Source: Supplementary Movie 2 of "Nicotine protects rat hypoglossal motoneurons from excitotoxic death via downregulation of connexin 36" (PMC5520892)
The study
The authors use brainstem slices from newborn Wistar rats (postnatal days 1–6). They block glutamate uptake with TBOA, a model of excitotoxic stress, and test how nicotine acts on hypoglossal motoneurons under this stress.

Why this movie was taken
It is one of three calcium recordings, with TBOA alone (Movie 1), nicotine + TBOA (this one) and the gap junction blocker carbenoxolone + TBOA (Movie 3). A 270 µm slice containing the hypoglossal nucleus was loaded with the calcium dye Fluo-3 AM (shown in grey, brighter when calcium inside the cell rises) and filmed with a 40x objective, lamp excitation at 488 nm and a CMOS camera, 150 ms exposure. Single panel. The authors took cells with a soma wider than 20 µm as motoneurons. A label, "Nicotine [10 microM]+TBOA [50 microM]", is present in the last frame but not the first; the exact moment of drug application is not stated. Recordings lasted 10 min in the study; the movie has no clock or scale bar, and its playback speed is not given.

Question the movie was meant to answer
Does calcium in the cells of the hypoglossal nucleus change when nicotine and TBOA are applied together, and if so, in which cells, how often and with what timing between cells?

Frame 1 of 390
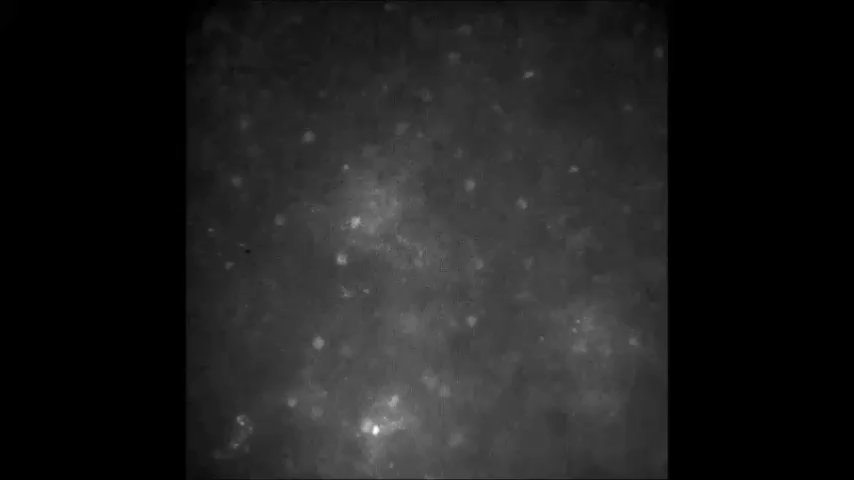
The hypoglossal nucleus holds the motoneurons that drive the tongue, embedded among interneurons and glia. In newborn rats these motoneurons receive glutamatergic drive, and some are coupled by gap junctions. Astrocyte transporters normally clear glutamate quickly; TBOA blocks them, so glutamate should build up, depolarise neurons through AMPA and NMDA receptors, and let calcium in through NMDA receptors and voltage-gated channels. In other work on this nucleus, such stress can recruit motoneurons into synchronous bursting, and sustained calcium load can damage them. Nicotine adds a second influence: nicotinic receptors can raise calcium or transmitter release, yet they also desensitise and may engage protective signalling. The recording tests which influence shows in the cells' calcium.

The slice is probably still at baseline, since the drug label is absent. Dozens of discrete somata stand out only modestly from a dim tissue background, consistent with low resting calcium in most cells. A few compact, very bright spots and clusters may be calcium-loaded, cut-damaged cells or simply heavily dye-loaded ones; one frame cannot separate these. The hazy patches probably mix neuropil with out-of-focus cells. Without a scale bar, motoneurons cannot be firmly told from smaller neurons or glia, and any rhythm or synchrony remains to be seen.

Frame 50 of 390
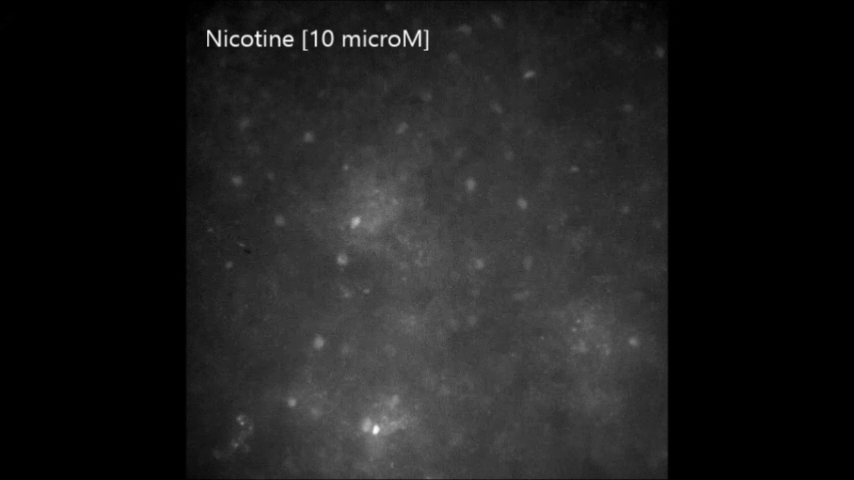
Several cells fire calcium transients of their own before any drug is labelled, so the nucleus is spontaneously active at baseline rather than silent. One soma in the middle of the nucleus and a few near the brightest cluster start raised and dim over the first 10–15 frames, like the tail of earlier transients, though their onset was not recorded and heavy compression flattens the opening frames. The round, bright soma beside the upper hazy patch then rises about 16%, peaking near frame 22, and the elongated soma just above the patch peaks near 27. Each rises within several frames and declines more slowly, as expected when calcium enters or is released and is then pumped out.

Nicotine is labelled alone from frame 35. A small soma close to the round bright one gives a brief transient at about frame 40, and a soma nearer the side edge is rising at 50, but no widespread or sustained rise follows. These look like the same kind of scattered events as before the label. Nicotine may not yet have reached the cells, or its receptors may admit too little calcium, or desensitise too fast, to show at most somata. The brightest spots show no transients, favouring heavy dye loading or lasting calcium overload over ongoing activity.

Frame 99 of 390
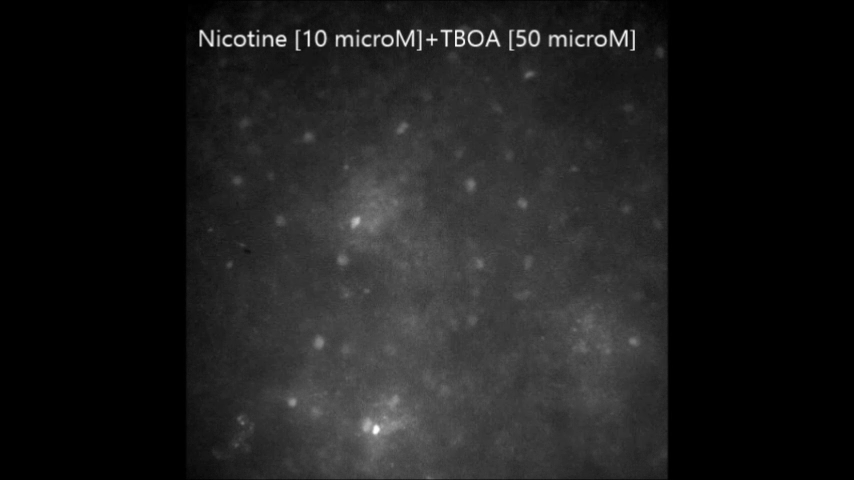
Scattered calcium transients continue as the condition changes from nicotine alone to nicotine plus TBOA, labelled from frame 68. Just before that label, a round soma between the upper hazy patch and the nearer side edge rises sharply, by nearly 30% at frame 66, and is back near its starting level by 75. The elongated soma just above the patch pulses twice, at about 80 and 99. It had already pulsed before any drug, so it is a repeatedly active cell rather than one switched on by TBOA.

The most network-like moment comes about 20 frames after the TBOA label. The round, bright soma beside the patch peaks near frame 87, up about 17%, and two somata in the same part of the field rise more weakly, at about 88 and 90. Shared synaptic drive or coupling could produce this, but a chance overlap of independently active cells could too, and most somata do not join. All three fall back within about 10–20 frames.

Blocking uptake does not itself excite neurons: TBOA must penetrate the slice and released glutamate must accumulate, so a delayed response is plausible. No lasting or general calcium rise has appeared by frame 99.

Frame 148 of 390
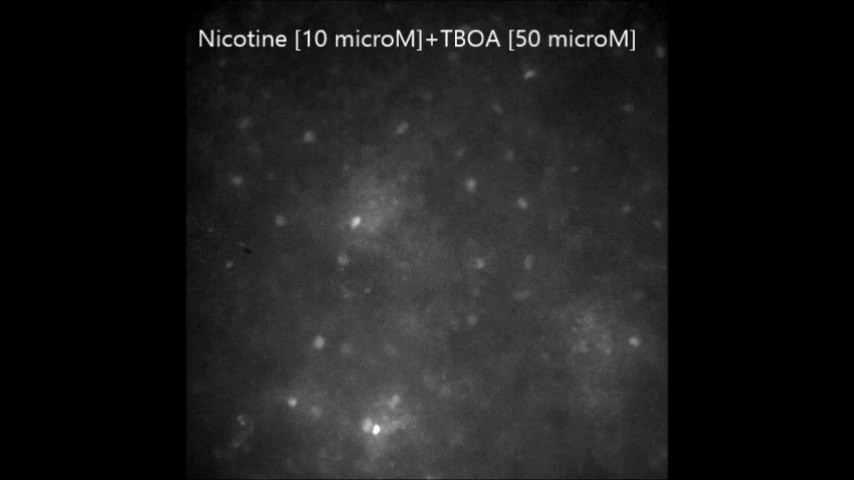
Several cells give calcium transients close together in the middle of this interval, the nearest the network comes to a shared event so far. The round soma between the upper hazy patch and the nearer side edge repeats its earlier rise, up about 16% near frame 134. A faint, elongated soma higher in the field and beyond the patch is raised from about 127 to 140, and a few others peak weakly between 127 and 147. They rise at different moments and last different times, so this is a loose cluster rather than a single synchronous burst. It exceeds what independent cells would do by chance only marginally, if at all.

The elongated soma just above the patch falls from its raised level at frame 99 to baseline by about 107, so its pulses last around 10 frames, with calcium probably extruded or taken into stores.

Most somata show no transient, and those that rose have recovered or nearly so by frame 148. Any glutamate accumulating behind the blocked transporters has therefore not loaded the cells lastingly with calcium. The soma below the patch fades and blurs slowly, which suggests a slight focus drift or dye loss rather than falling calcium alone.

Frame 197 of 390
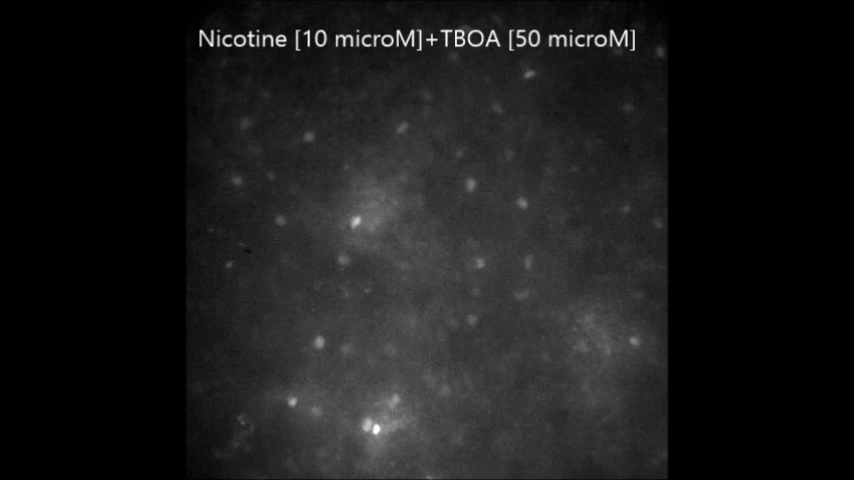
Several cells fire calcium transients under nicotine plus TBOA, and the longest belongs to a faint soma at the edge of the field, on the side away from the upper hazy patch. It is at rest at frame 156, rises within about three frames between 160 and 163, is strongest near 174 and is nearly back by 197. The abrupt rise and slow fall suggest rapid entry or store release of calcium, then gradual clearance by pumps and stores. If the movie spans 10 min, this lasted close to a minute, longer than a single spike would explain. Prolonged firing or a glial store-release event would fit, but the cell's identity is unknown.

Other cells are active too. The elongated soma just above the patch pulses again at about 164, far across the field from the edge cell. The round soma on the nearer side rises near 190, and the bright soma beside the patch near 187. These last two could share drive, but they overlap only loosely and return to or near baseline.

One soma in the brightest cluster brightens by about 8% between frames 156 and 172 and stays up, while its neighbours change little. That may be slow calcium loading in one cell. There is still no general rise and no nucleus-wide burst.

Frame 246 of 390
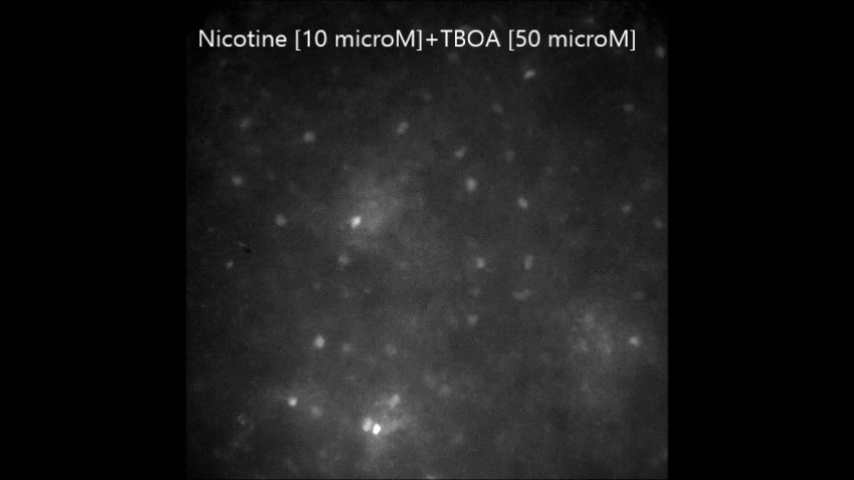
Calcium activity moves from cell to cell under nicotine plus TBOA, ending with one small soma that switches abruptly to a high level. This soma, close to the round bright cell beside the upper hazy patch, stays low until frame 245 and then jumps within a frame or two, standing out clearly at 246. So fast a rise suggests calcium entry during firing or strong synaptic drive, or abrupt store release.

Earlier in the interval a soma in the middle of the nucleus peaks near frame 200, and the elongated soma above the patch pulses again at about 204. A soma nearer the side edge follows at about 214. A soma beside the patch gives a sharp transient of only a few frames near 242, the briefest clear event so far.

The elongated soma has now pulsed repeatedly, at irregular intervals of roughly 20–50 frames, so at least one cell is recurrently active. The others show no common rhythm with it, and the round bright cell does not rise with its small neighbour by frame 246. Glutamate may be building up behind the blocked transporters, but it has caused no general calcium loading. Nicotine could be limiting recruitment, though this recording alone cannot show it.

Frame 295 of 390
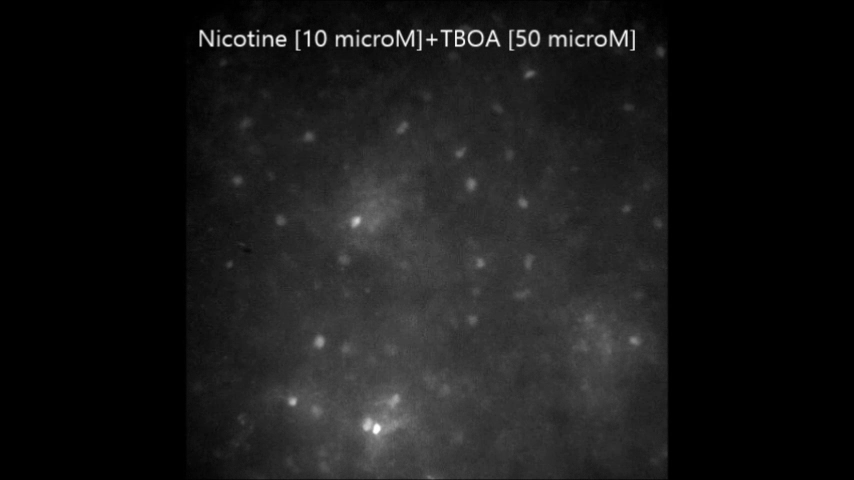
One small soma holds high calcium through this interval while other cells give short transients around it. The soma that jumped at frame 246 keeps rising to about 265, reaching more than twice its former contrast with the tissue, and has lost only about a fifth of that rise by 295. Its neighbours do not brighten to match, so a focus shift is unlikely. Sustained depolarisation, repeated firing or prolonged store release with slow clearance could hold it up.

The cells otherwise remain individually active. The soma nearer the side edge has small peaks at about 252 and a larger one, about 16%, at 279. The elongated soma above the upper hazy patch is raised around 262 and is high again at 295. The bright soma beside the patch swells slightly near 252, soon after its small neighbour jumped. This is a hint of local spread or shared input, but too small to establish either.

There is no nucleus-wide burst. If the movie spans the full 10 min, TBOA has been labelled for nearly 6 min, so slow drug penetration is a weaker explanation for the limited recruitment. Nicotine restraint becomes more plausible, though this slice may simply respond weakly, and spikes too brief to load the soma with calcium would be missed.

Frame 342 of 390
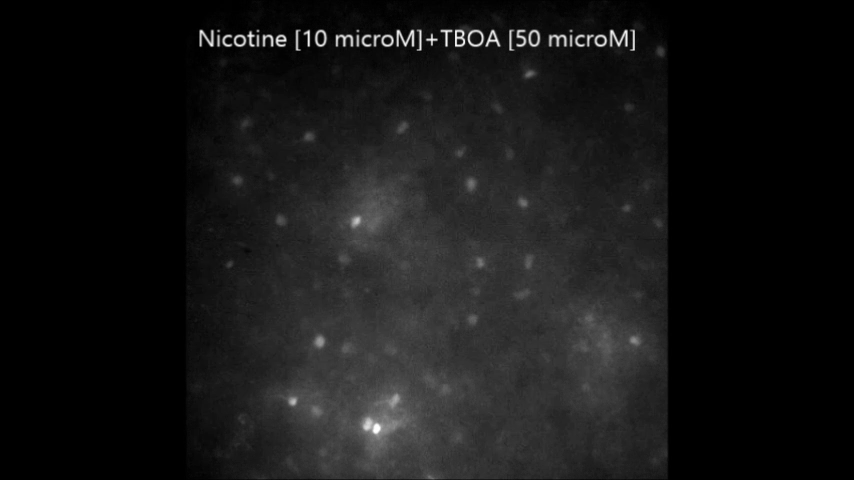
The small soma that jumped at frame 246 steadily clears its calcium, which makes that event a very prolonged transient rather than a lasting overload. By frame 342 it has lost almost two-thirds of its rise, while the brighter round soma beside it holds its level, so bleaching or focus alone cannot explain the fall. Pumps and stores are probably removing calcium faster than it enters, as input or firing subsides. If the movie spans 10 min, the cell has been raised for more than two minutes.

Other cells still give brief events. The elongated soma above the upper hazy patch peaks at about frame 297 and shows a weaker swelling near 338. The round soma between the patch and the nearer side edge rises about 13% near 336, having been quiet for over 100 frames. The weak swelling and the larger rise nearly coincide, but most somata do not join, so a loose overlap is a better description than a synchronous burst.

The surrounding tissue dims gradually, probably by bleaching. With transients still starting and recovering, these cells keep handling calcium well this late after the TBOA label. Nicotine restraint remains possible but is not shown by this recording alone.

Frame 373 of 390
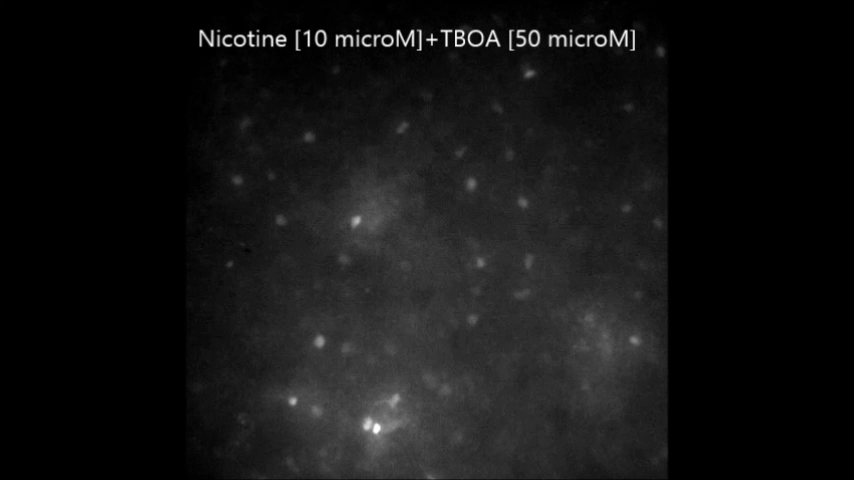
A few cells are still firing transients late under nicotine plus TBOA, without recruiting the rest of the nucleus. A small soma near the upper hazy patch, toward the nearer side edge and next to a moderately bright cell, is barely visible through about frame 358. It then roughly doubles its contrast by 362, stays up until about 370 and is fading again by 373. The fast rise, plateau and fall are those of a real calcium transient, from firing, synaptic drive or store release, and not of a lamp or focus change, because its bright neighbour does not follow.

The elongated soma above the patch pulses again at about 357, up roughly 14%, continuing the recurrent activity it has shown since before the drugs. The small soma raised since frame 246 continues its slow return.

These events come within several frames of one another but differ in shape and duration, so they do not amount to a coupled burst. The hazy patch fades with the wider background, probably through dye bleaching rather than loss of neuropil activity. No widespread calcium overload has developed, but that does not establish that nicotine prevented it.

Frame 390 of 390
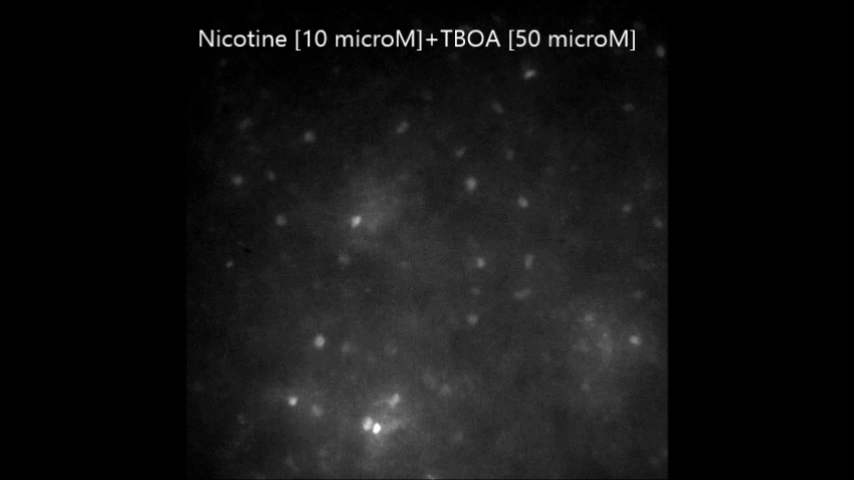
The nucleus ends with scattered calcium activity still under way. The small soma that brightened near frame 362 returns close to baseline by about 378, then rises again to about the same height by 390, so this cell repeats its transient. A soma in the middle of the nucleus peaks weakly near 385, and the round bright soma beside the upper hazy patch starts to climb in the last few frames. The final two rises overlap at the end of the recording, which cuts off before either can be followed.

Over the whole recording a minority of cells fire slow transients, one repeatedly, mostly out of step, and at a rate that does not clearly rise once TBOA is labelled. If the movie spans 10 min, uptake has been labelled as blocked for about 8 min. That fits nicotine limiting recruitment, perhaps by restraining glutamate release or the coupling between cells, but a weakly responsive slice would look the same. The active somata span only about 2% of the field width. A 20 µm cell of that relative size would need a field near a millimetre, wider than a 40x objective normally shows, so many are probably smaller than the motoneuron criterion and may be interneurons or glia.

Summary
Hypoglossal motoneurons sit among interneurons and glia and receive glutamate that astrocyte transporters normally clear. Blocking those transporters with TBOA should let glutamate accumulate, depolarise neurons and load them with calcium; in other work on this nucleus it can recruit synchronous bursting. Nicotine may counter this: 10 µM is reported to protect rat hypoglossal motoneurons (PMC8431663).

Here a minority of cells fired slow calcium transients throughout, including before any drug label. Nicotine was labelled from frame 35 and TBOA from 68. Typical events rose 10–20% and lasted about 9 frames, or 14 s if the movie spans 10 min. The elongated soma above the upper hazy patch pulsed about ten times. Small groups of cells were raised together around frames 87–90 and 127–139. Two events were much longer: an edge soma from 160 to 197, and a small soma that jumped at 246, peaked near 265 and had largely recovered by 390. No nucleus-wide burst or general overload appeared.

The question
The movie answers this partly. Calcium changed in roughly a fifth of the 90 brightest spots, 17–24 depending on threshold, some of them only once and near the noise. Events were about as frequent before the TBOA label as after it. The most active cell pulsed at irregular intervals of about 20–50 frames, so no fixed period can be given. Peaks in different cells coincided only slightly more often than chance, at the margin of significance, so some shared drive is possible but synchrony is not established.

The TBOA-alone recording (Movie 1) differs in timing: its label appears at frame 24, and most of its transients crowd into frames 200–300. No such wave of recruitment appears here. This fits nicotine restraint, but one slice per condition cannot prove it. Cell types are unresolved: the somata span about 2% of the field, small for 20 µm motoneurons at 40x, so many may be interneurons or glia.

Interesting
First, a granular cluster beyond the brightest cells fades throughout and is nearly gone by 390. A soma below the hazy patch also loses about half its signal and blurs, while some other somata sharpen slightly. Slow focus drift is therefore a good explanation, with dye leak from damaged cells as the alternative. I am sure of the fading, unsure of the cause. Propidium iodide and a z-stack would test it.

Second, about a third of the 45 brightest somata gain signal by frame 280 although the tissue dims, most strongly a soma beside the brightest cluster, by about 30% from frame 45. This could be slow calcium loading. However, typical somata gain against their surroundings to a similar degree in Movies 1 and 3, so dye redistribution, uneven bleaching or focus may explain most of it. A ratiometric dye would test it.

Third, the small soma near the bright round cell rose within a frame or two but took over two minutes to recover, if the movie spans 10 min. Slowness does not identify it: in striatal slices both putative neurons and astrocytes show calcium transients lasting up to about 200 s, driven by store release and resistant to tetrodotoxin (PMC3893197). Sulforhodamine 101 labelling, tetrodotoxin and store depletion would separate firing from glial or store events.

